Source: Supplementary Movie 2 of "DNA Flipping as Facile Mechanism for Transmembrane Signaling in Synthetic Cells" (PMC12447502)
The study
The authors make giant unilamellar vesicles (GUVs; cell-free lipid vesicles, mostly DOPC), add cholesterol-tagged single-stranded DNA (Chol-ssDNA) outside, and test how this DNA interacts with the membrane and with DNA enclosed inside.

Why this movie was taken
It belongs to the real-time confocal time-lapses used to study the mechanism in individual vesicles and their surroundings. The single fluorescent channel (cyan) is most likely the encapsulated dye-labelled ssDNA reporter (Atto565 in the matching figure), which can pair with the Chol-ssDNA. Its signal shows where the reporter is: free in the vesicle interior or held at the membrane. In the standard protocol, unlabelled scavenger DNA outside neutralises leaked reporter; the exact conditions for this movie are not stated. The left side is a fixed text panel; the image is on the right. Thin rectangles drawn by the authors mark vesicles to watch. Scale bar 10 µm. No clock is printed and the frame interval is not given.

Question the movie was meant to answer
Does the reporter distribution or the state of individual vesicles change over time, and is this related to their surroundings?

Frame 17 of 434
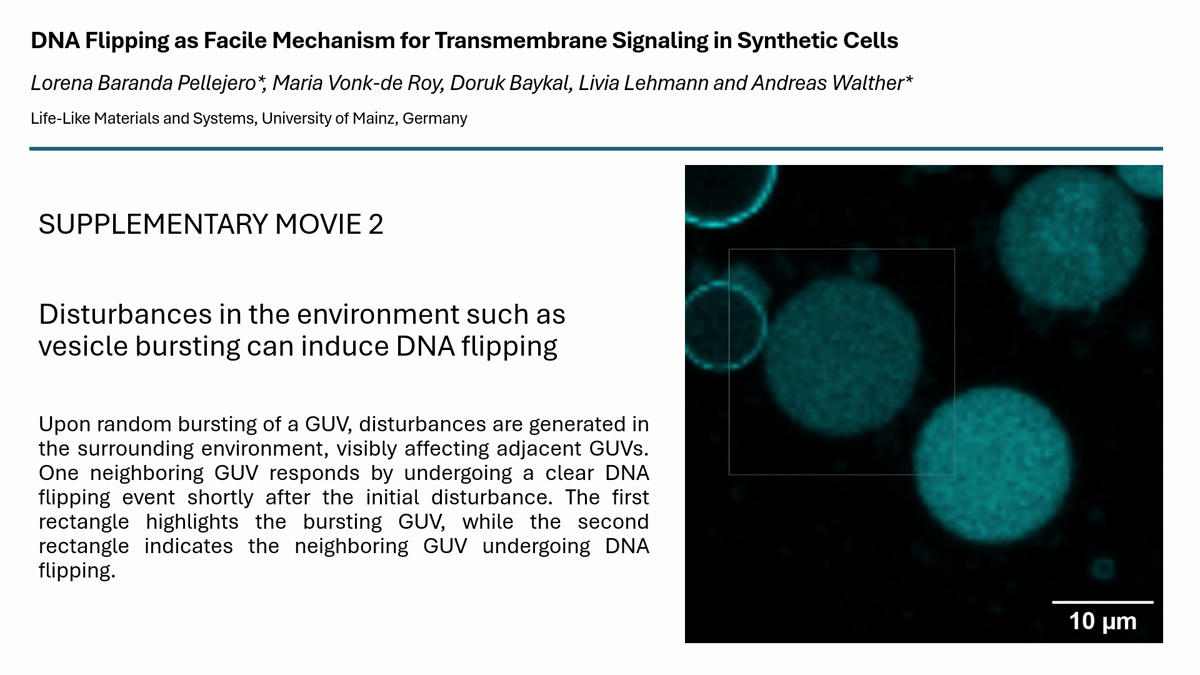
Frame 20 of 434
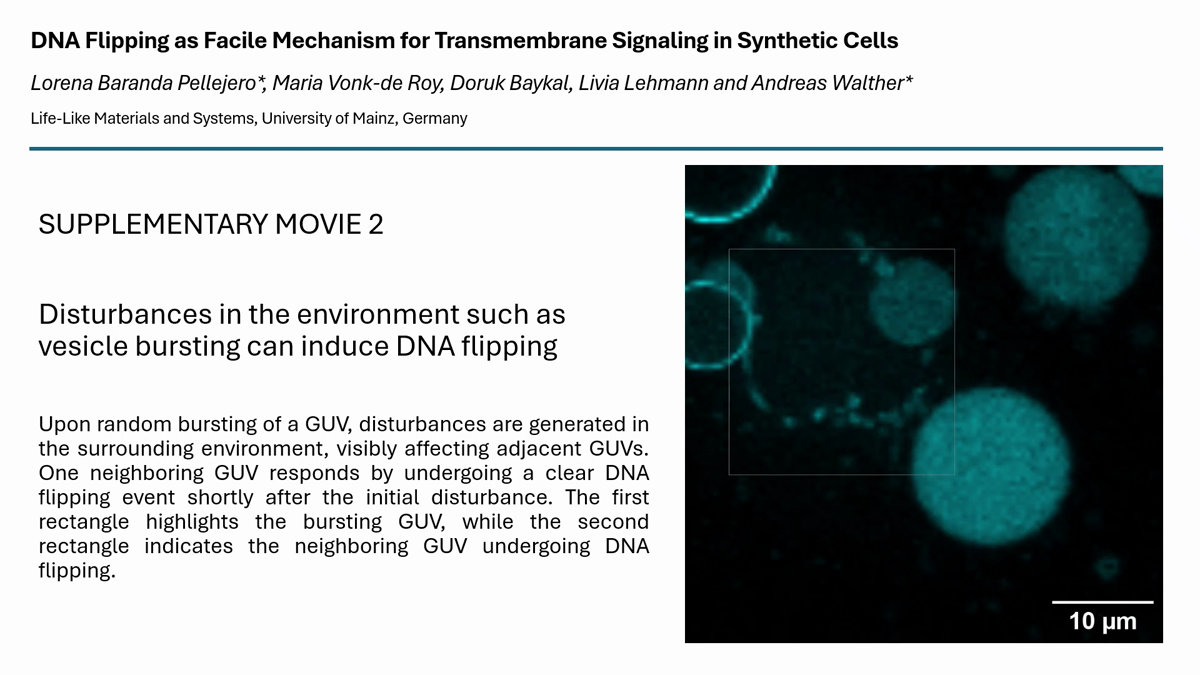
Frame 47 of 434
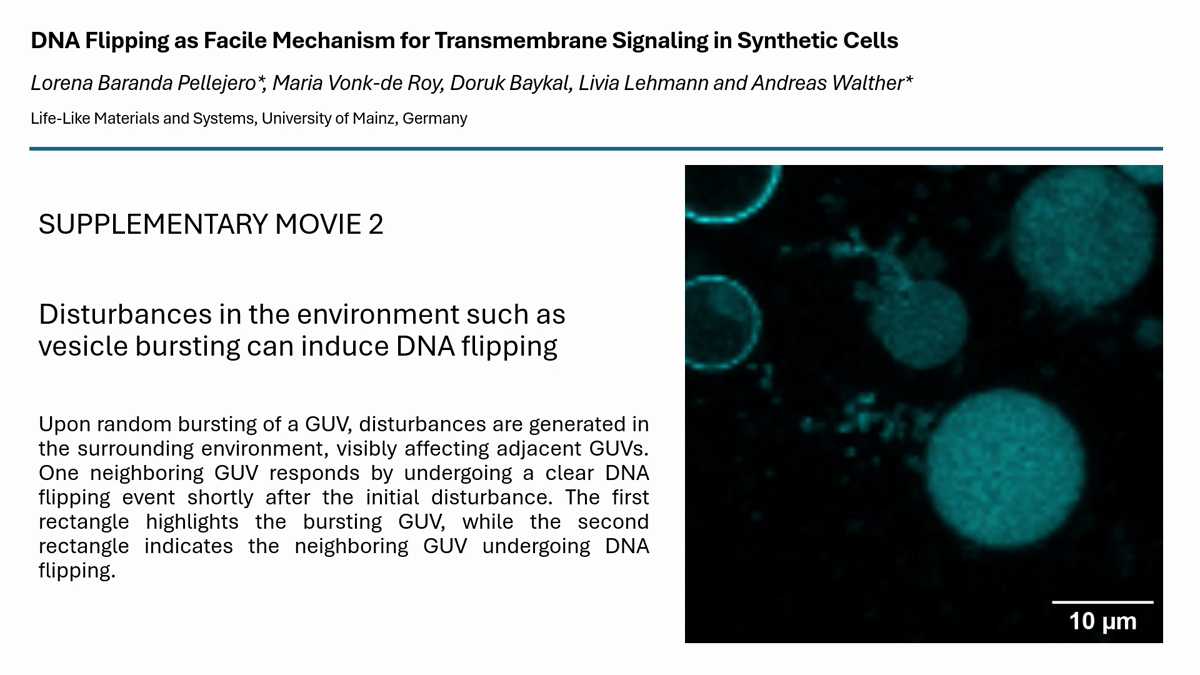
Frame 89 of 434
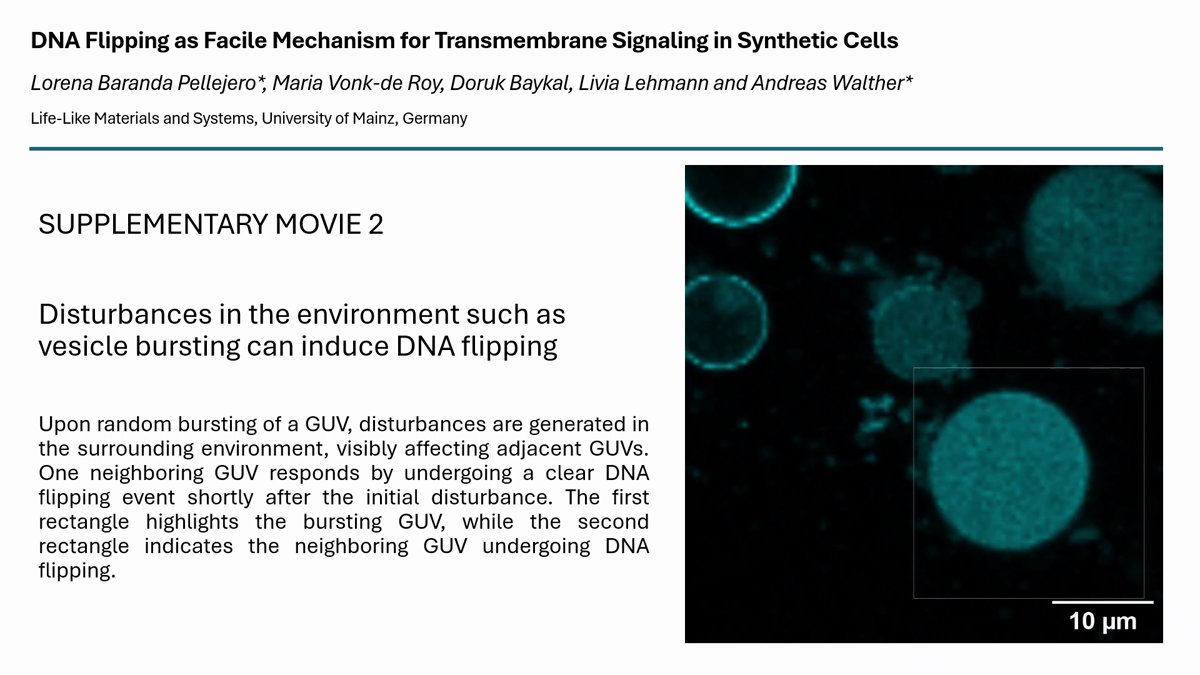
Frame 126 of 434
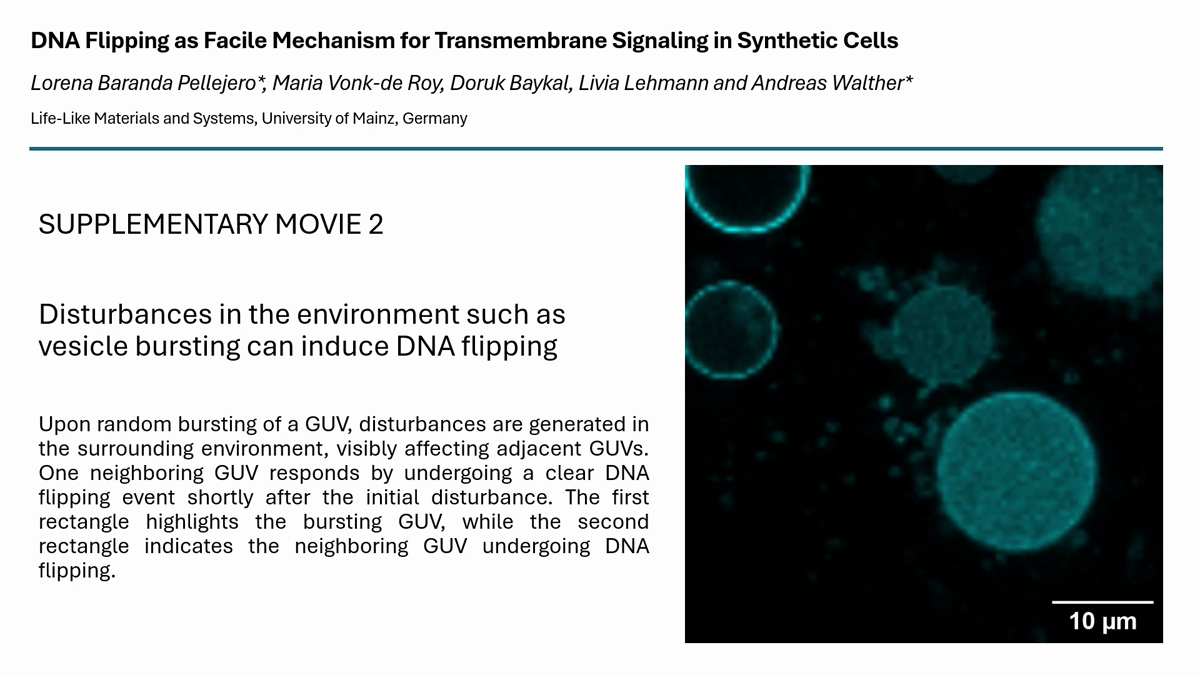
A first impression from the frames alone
Reporter leaks out and the rim begins at the same place on the membrane. Seen in frames and notes: at frame 62 a haze of reporter appears outside one side, the vesicle narrows by about 2%, and it shifts away from the haze. Rim signal then starts on that side and becomes continuous by about frame 126. Inference: one transient pore probably let reporter out and Chol-ssDNA in, and the captured complex then spread through the fluid bilayer. This would make flipping edge transport at a pore, not slow flip-flop over the whole surface. The early uneven rim would record the entry site.

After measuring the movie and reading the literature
Vesicle springs a leak where its rim begins
In one synthetic cell, a sudden 2% shrinkage and a one-sided squirt of fluorescent DNA appeared in the same image in which the membrane on that side began to light up; a second vesicle, in another movie, also shrank suddenly as its rim appeared, but without a clear squirt.

No leaflet, two-colour or z test is possible on this single-channel movie, so what follows shows coincidence in space and time, not mechanism.

When one vesicle bursts, its bright neighbour stays evenly filled for eleven more acquired images. Then, in one image (file frames 62-64), four things appear. Reporter haze rises 10-11 grey levels on the right and upper right, away from the debris, against a 99% null of 2.4. The vesicle's radius falls 2.0%, about ten times usual variation. It moves 7 px away from the haze while two neighbours barely move. Its rim begins on the haze side only, 17 degrees from the haze direction. The first reader's observation is right, although leak and rim are simultaneous at this sampling.

Two later, weaker coincidences were missed: at file frames 98 and 200 the radius falls 0.5% and 1.7% and the rim steps up on one side. Haze there is faint, and at 98 it points 49 degrees from the rim step. The post hoc permutation p is 0.00065, but event 2 barely exceeds ordinary drops, a 70% edge threshold loses events 2 and 3, neighbours shifted at event 3, and afterwards the rim also climbed gradually.

In Movie 1 one vesicle shrinks 1.5% in the image in which its rim is born. It has no clear haze and only one shrinkage. So shrinkage at onset holds in 2 of 2 measurable vesicles, clear leak in 1 of 2, repeated steps in 1 of 2. One flip in Movie 3 and three in Movie 4 could not test it.

The best explanation for the first event is a brief large pore that let lumen out and Chol-ssDNA in; this link is inferred. The chief rival is leaked reporter caught on the outer face. The earlier burst cloud beside the same vesicle made no rim, which weakens but does not exclude it.

The source paper already reports local onset, spread and transient pores and shows this movie for burst-triggered flipping. In the parts read it does not mention the leak or shrinkage, and it argues against multi-stage flipping and against pores that pass small molecules; Figures 4-6 and S8 were not opened as images. Swell-burst cycles with brief leaky pores are known. What is left as new is their apparent coincidence with DNA entry, in one vesicle clearly and a second partly.

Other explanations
(1) Leaked reporter caught by Chol-ssDNA on the OUTER leaflet, about 22%. For: haze is on the rim side; burst debris lights up at once; scavenger in this movie is not stated. Against: at file 22 the burst cloud lay beside the upper-left face at about 10-20 levels (partly debris) yet the rim stayed at 0.90-0.92; the rim kept growing after the haze faded; the paper's nuclease-resistant rings are internal in general. The deciding leaflet test cannot be run here. (2) Z-jump mimicking shrinkage, about 10% (more for event 3, where ring and remnant shifted 2-3 px). Against it at event 1: ring and remnant moved at most 0.3 px, and focus cannot make a one-sided haze. The slow growth of radius may itself be partly z-drift. (3) Haze from the burst vesicle, about 2%: opposite side, 11 images later. (4) Display, bleaching or splicing, about 1%: lumen 107.4 to 105.2 without a jump.

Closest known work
Nearest: PMC12447502 (source; opened): local rim onset and inferred transient pores are the same; the visible leak, shrinkage and their alignment with the rim are what is left as new. PMC4197780 (eLife 2014; opened at passages): swell-burst cycles with short-lived micrometre pores, partial solute loss and resealing; same mechanics, no DNA entry or rim. PMC10859933 (JACS 2024; opened at passages): pulsatory poration and solute exchange from internal buds; no anchored DNA crossing. PMC11292251 (search abstract only): calcein leakage precedes nona-arginine entry in E. coli; different system, no spatial match. Karatekin 2003 seen only as a citation.

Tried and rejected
No diffusion fit: no clock. Movie 3 radius fits were unstable in the contact vesicle (MAD-sd 0.63 px, spurious drops before onset, apparent radius rising during rim growth). Movie 4: three flips, radius flat or slightly rising, too small to test. Movie 1 arc-only fits: the drop at 76 is largest on the 160-350 deg arc, second on 200-340 deg, and not in the top three on 150-280 deg, where the fit is noisy (MAD-sd 0.22, 0.42, 0.86). A re-seeded Movie 1 fit from frame 50 locked on neighbours; the chain from frame 4 is used. Movie 4 background-haze search gave NaN. Checks crashed. Scale-bar counts in checks caught the white page and are not used.

